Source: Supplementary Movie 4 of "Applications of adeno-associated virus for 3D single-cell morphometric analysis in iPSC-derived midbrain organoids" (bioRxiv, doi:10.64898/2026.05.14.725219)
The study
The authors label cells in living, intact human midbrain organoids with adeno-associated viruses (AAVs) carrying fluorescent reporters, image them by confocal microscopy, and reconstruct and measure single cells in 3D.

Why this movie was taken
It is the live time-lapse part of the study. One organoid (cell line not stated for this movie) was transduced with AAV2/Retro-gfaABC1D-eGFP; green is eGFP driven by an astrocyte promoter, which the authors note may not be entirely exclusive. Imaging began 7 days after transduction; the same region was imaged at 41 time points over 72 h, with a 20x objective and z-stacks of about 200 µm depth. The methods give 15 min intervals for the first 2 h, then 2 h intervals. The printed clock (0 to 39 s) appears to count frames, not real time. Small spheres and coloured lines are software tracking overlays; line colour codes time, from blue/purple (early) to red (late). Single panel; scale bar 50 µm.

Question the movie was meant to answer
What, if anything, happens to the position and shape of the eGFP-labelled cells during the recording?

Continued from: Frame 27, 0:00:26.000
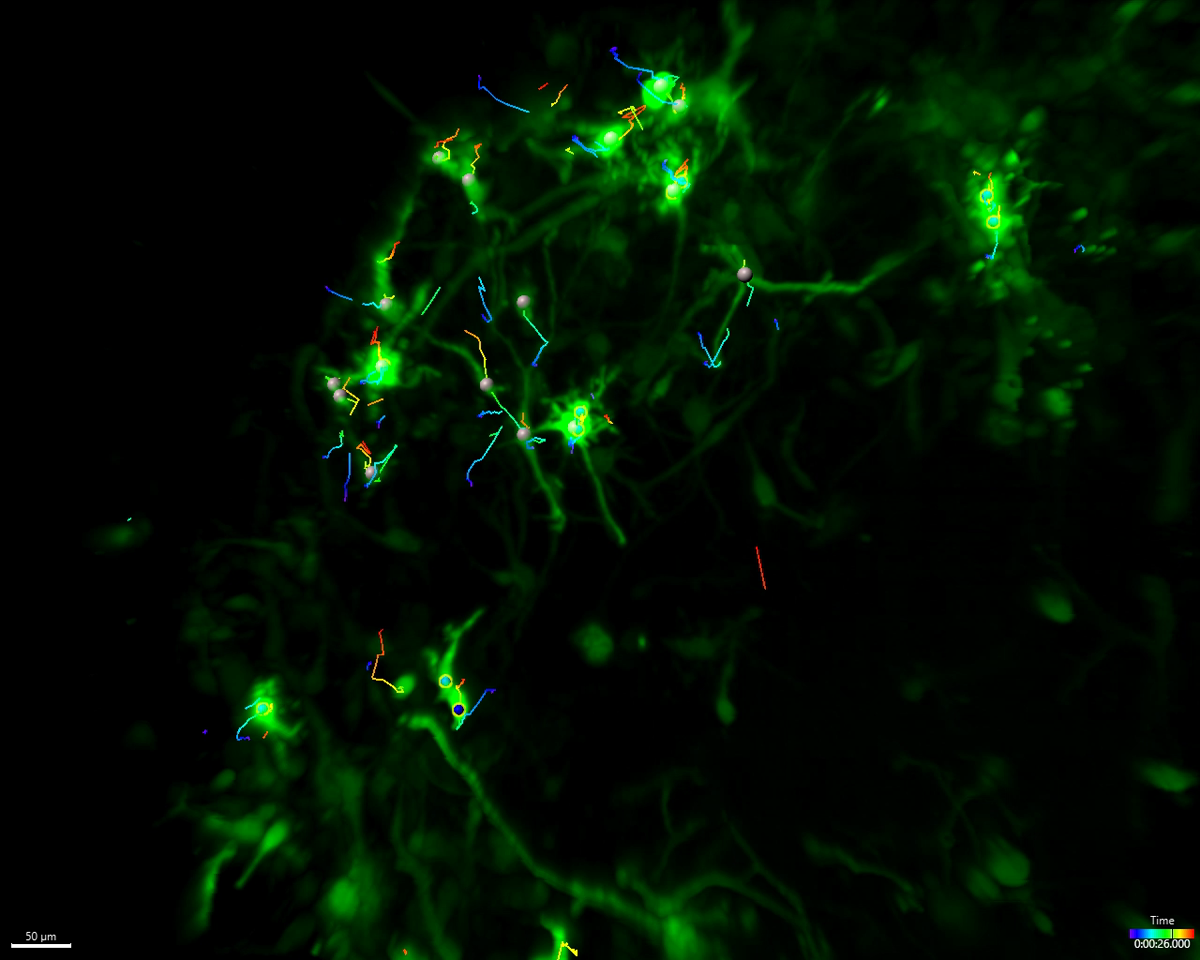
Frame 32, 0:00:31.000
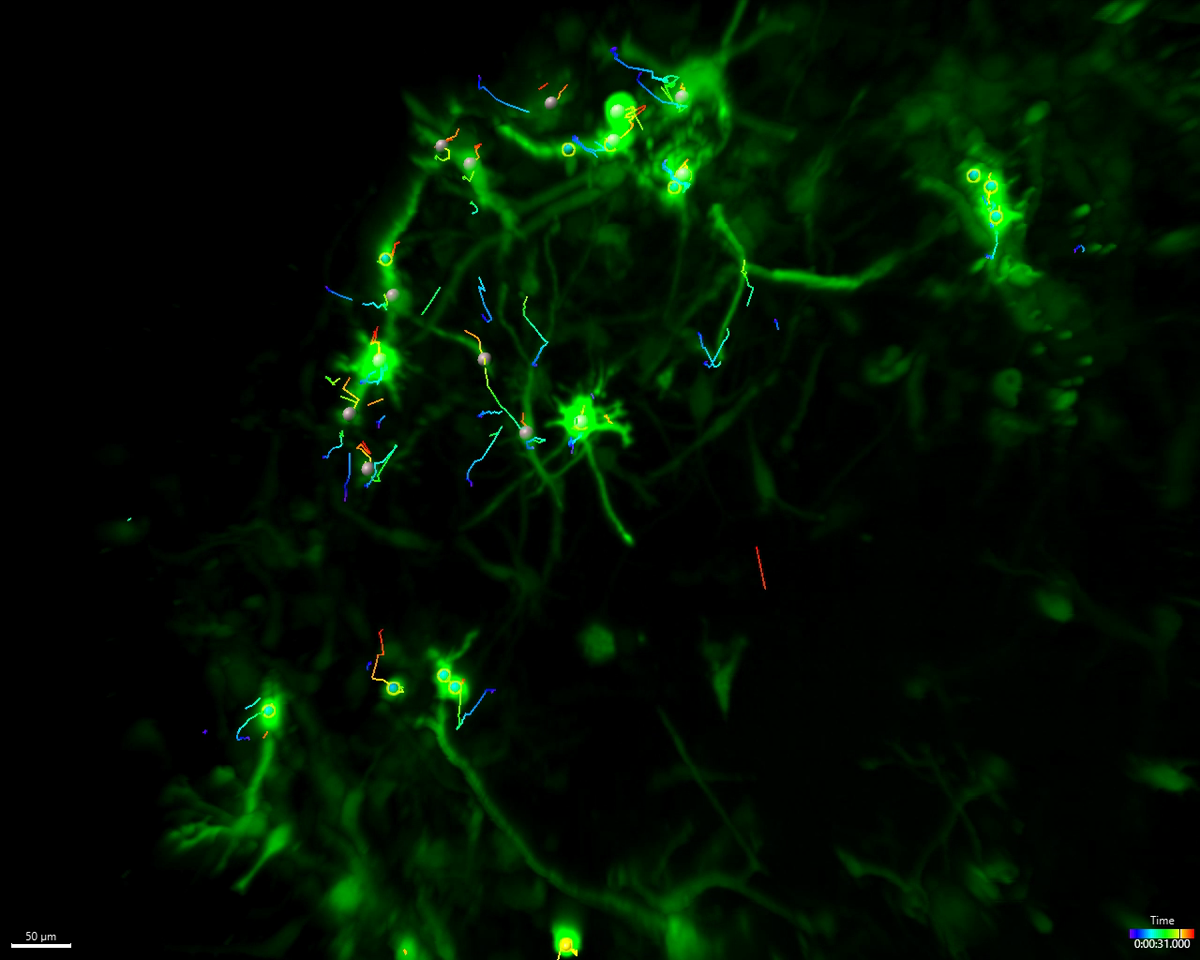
The labelled cells again exchange processes while most somata stay anchored, so over roughly 10 h shape changes more than position. The spiky central cell gathers its short projections into fewer, thicker, branched arms, and its long process thickens and brightens again. This weakens my suggestion that it was giving up a dominant process for a stellate form. The spindle-shaped cell, which had just lost its process, sends out another, about 70 µm long and soon thick, so its cycle of withdrawal and regrowth repeats.

The bright cell below withdraws most of its upper arm, early in the interval, ending compact; its polarity is again transient. The lower-left cell does the opposite: late on, a thick process about 90 µm long descends from it to a branched end, probably outgrowth, though overlap with a dim neighbour could exaggerate it.

Deeper in, the once-rounded cell fills its new process and its body rises about 30 µm into a triangular shape, while the tissue around it moves 1-3 µm; it may be starting to migrate. At the upper margin, a bright round soma shifts about 35 µm beside a lengthening curved process, while nearby somata barely move. A dim cell left of the central cell travels about 20 µm, slowing. Both suggest individual motility, although the latter lies along a process and could be a moving swelling.

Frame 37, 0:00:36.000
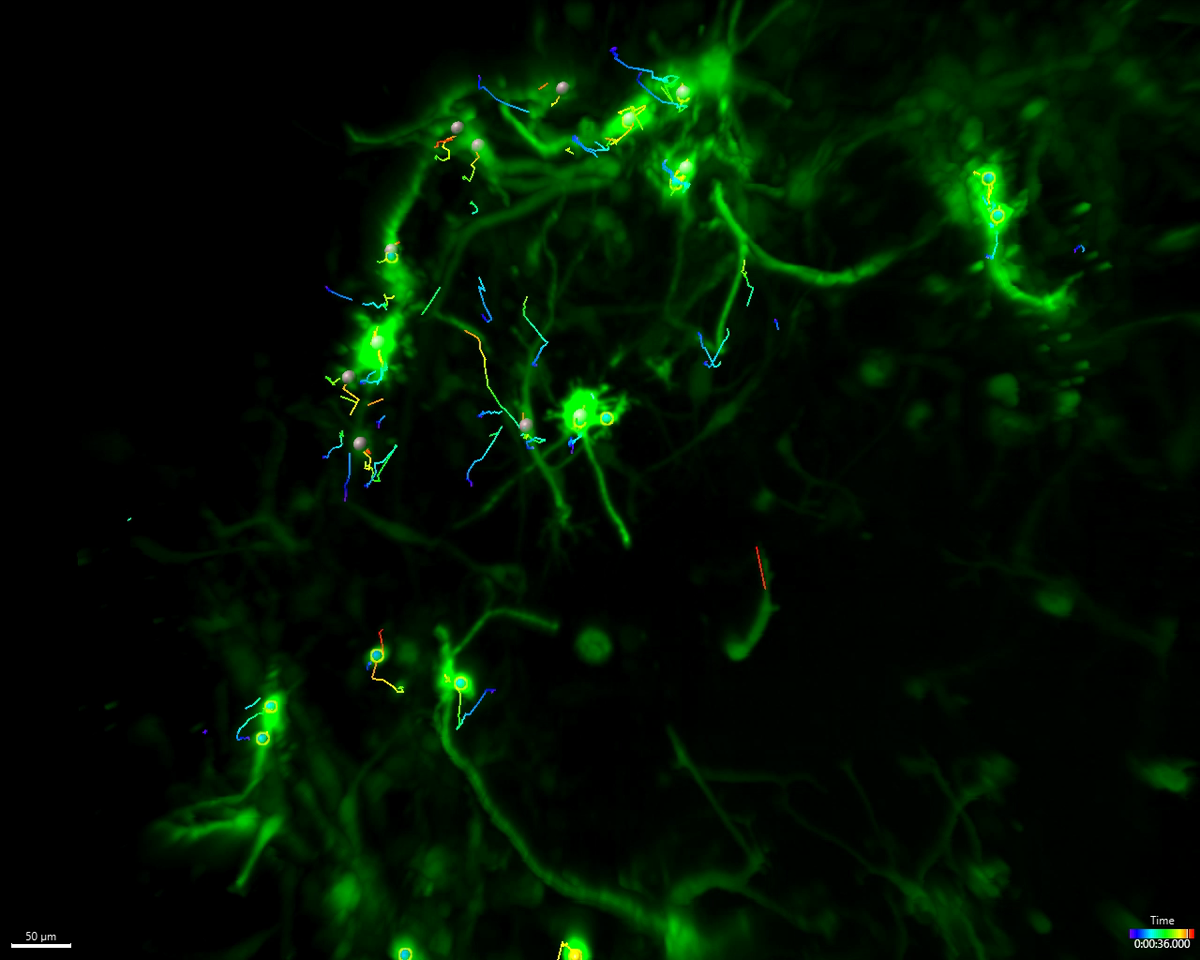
The labelled cells rebuild their processes again over roughly 10 h, and one deep cell prepares to travel. The deep triangular cell drops its side arms and, within one frame, pushes its leading process about 60 µm further, becoming a curved rod with its body still at the rear. A long leading process ahead of a lagging soma suggests migration rather than collapse of an arbor.

The cell below the spiky one, compact a moment ago, grows a branch in two bursts: about 40 µm up to a dim branched cell, a pause beside it, then a turn and a 60 µm sideways segment. Contact may have redirected the tip. The long lower process now lies in line with this branch, so which cell owns it is uncertain. A small round cell beside it moves about 30 µm. The far-right cell gathers its ragged lower edge into a curved process reaching about 70 µm, probably as microtubules bundle in one dominant extension. The spiky cell trades thick arms for short projections around a rounder soma while its long process holds.

Left-margin somata shift mostly upward by 15-30 µm, but the tissue around them moves only about 3-5 µm, so deformation explains little; reshaping somata or swapped track markers could. The dim body left of the spiky cell advances another 30 µm along a process before its track ends. The bright round upper soma vanishes in one frame, leaving an elongated body, so its earlier shift may have been transient rounding.

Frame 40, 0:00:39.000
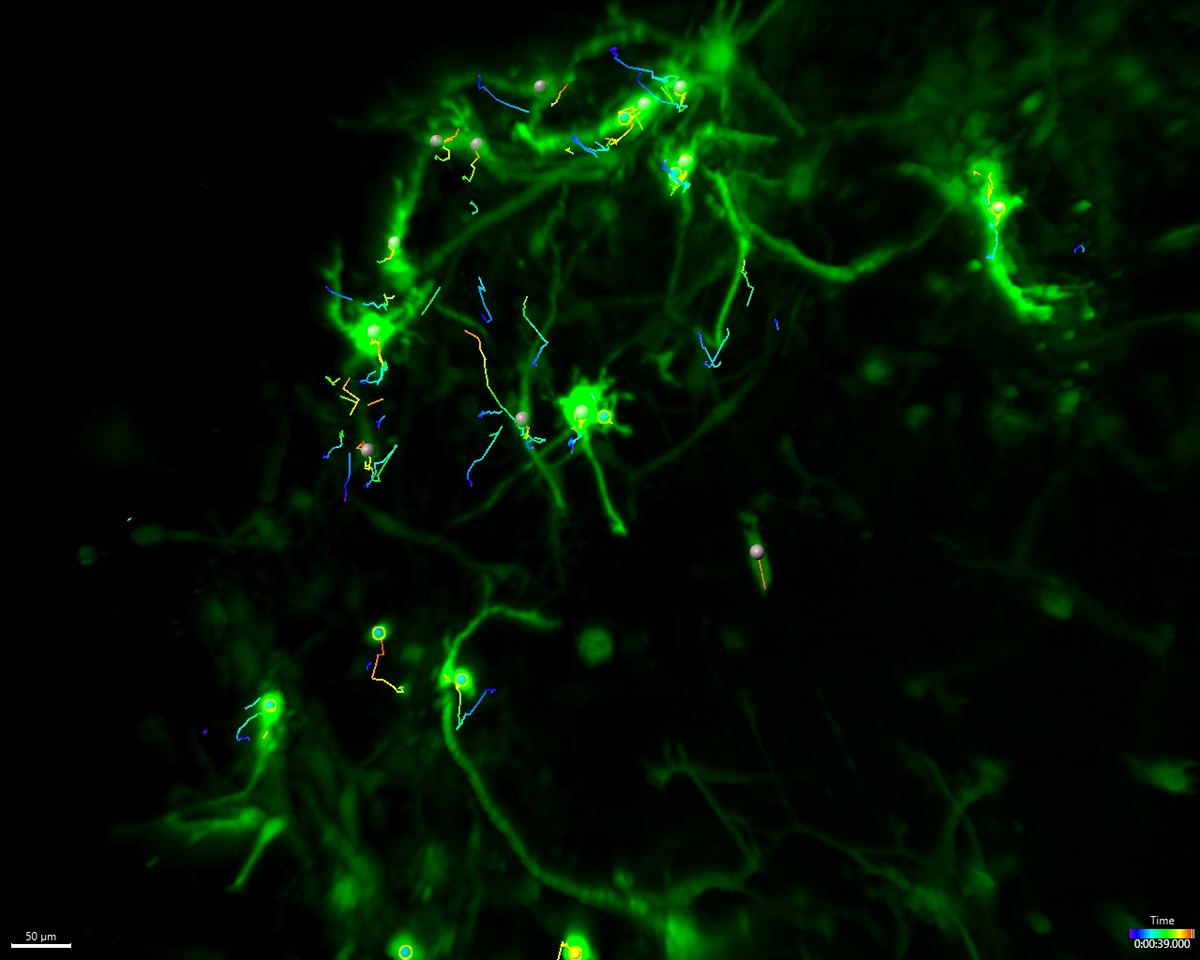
The labelled cells end the recording still remodelling, mostly around anchored somata, while one deep cell completes a clear migration. Over about 6 h, the deep cell that had formed a curved rod empties its thick lower end as its body advances roughly 70-80 µm along the line of its leading process, consistent with soma translocation and rear withdrawal. The surrounding deep tissue shifts only about 1 µm, so the movement is its own.

The bright left-margin cell sprouts spikes that lengthen into curved arms, the longest about 60 µm, while its soma moves about 10 µm, as expected of actin-led branching. The far-right cell's smooth process frays into a broad tuft, so its apparent bundling was reversible. The spiky cell and the branch below it largely hold. A small round cell moves 20 µm while its bright neighbour barely shifts.

Two upper bodies shift outward at different times around a still one, favouring local movement over tissue deformation. Such mixed behaviour fits immature glia or progenitors, but identity remains unproven.

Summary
Human midbrain organoid cells carrying gfaABC1D-driven eGFP behave as a plastic glial or progenitor population: most bright somata stay broadly in place while processes grow, retract and regrow, and a few deep cells migrate. Times assume the stated sampling. During the first 2 h (clock 0-8) the architecture mostly holds, apart from fine protrusions. By about 6 h (clock 10) the spiky central cell extends its long process, while the thick radial-glia-like cell shortens and upper-left margin somata shift inward, probably through tissue compaction. That cell contracts to a spindle by about 18 h (clock 16), regrows a forked process by 28 h (clock 21), loses it by 38 h (clock 26) and sends out another by 46 h (clock 30). An isolated far-right cell fragments from about 10 h (clock 12), probably dying. From 28 to 64 h (clock 21-39) neighbours remodel out of step; the cell below the spiky one builds and withdraws branches, and a later branch there, of uncertain ownership, reaches about 110 µm. Growth and retraction at this pace suggest cytoskeletal turnover, which eGFP does not show directly.

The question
Largely answered. Shape changes clearly and often reversibly: compare clock 0, 10, 16 and 21 for the radial-glia-like cell, and 21, 31 and 39 for the branching cell. Position changes in two ways. The spiky, left-margin and lower-left somata end about 25-45 µm from their starts, mainly in one direction; nearby tissue moves about 8-14 µm, so slow deformation or drift explains part of this. A few deep cells migrate through tissue that hardly moves: a dim cell beyond the spiky cell's process covers about 120 µm in 10 h (clock 15-20), a stellate cell's soma probably moves about 60 µm into its own process (clock 16-21), and a rounded cell extends a leading process and ends about 135-145 µm away (clock 21-39, mostly after 34). Only part of the last path carries a track in this movie, and broken tracks, 2 h gaps and projected depth limit firm rates. Promoter specificity leaves astrocyte identity open.

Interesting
1. The labelled network becomes richer in fine processes. One curved process appears to grow from the far-right side to the upper cell cluster by about clock 17, then thickens. This could be maturation and contact formation, or eGFP accumulating in existing processes, since overall signal rises by about a third after clock 16. Low to moderate confidence; a constitutive membrane reporter and gap-junction dye transfer would separate these.

2. Thick processes come to run along the upper-left margin (clock 31-39), beside the left-margin cell's new arms. They could be starting a glia limitans-like boundary, as astrocytes form at brain surfaces. Low confidence; stain for GFAP, AQP4 and laminin after imaging.

3. The radial-glia-like cell contracts and regrows, while the spiky cell keeps its long process and changes its short ones. Human neuroepithelial cells retract and regrow their basal process at division, whereas radial glia were seen to keep theirs (PMC5290330), so the first cell may be less committed than its shape suggests, although no division is visible. In mouse cortex, astrocyte progenitors migrate (PMC9630450), as the deep cells here do. Reversible remodelling: fairly sure; the identity links: speculative. Imaging the same cells every 10-15 min, then staining for SOX2, HOPX, S100B, GFAP and DCX, would test identity; ROCK or myosin II inhibition would test contractility, with low-light controls for phototoxicity.

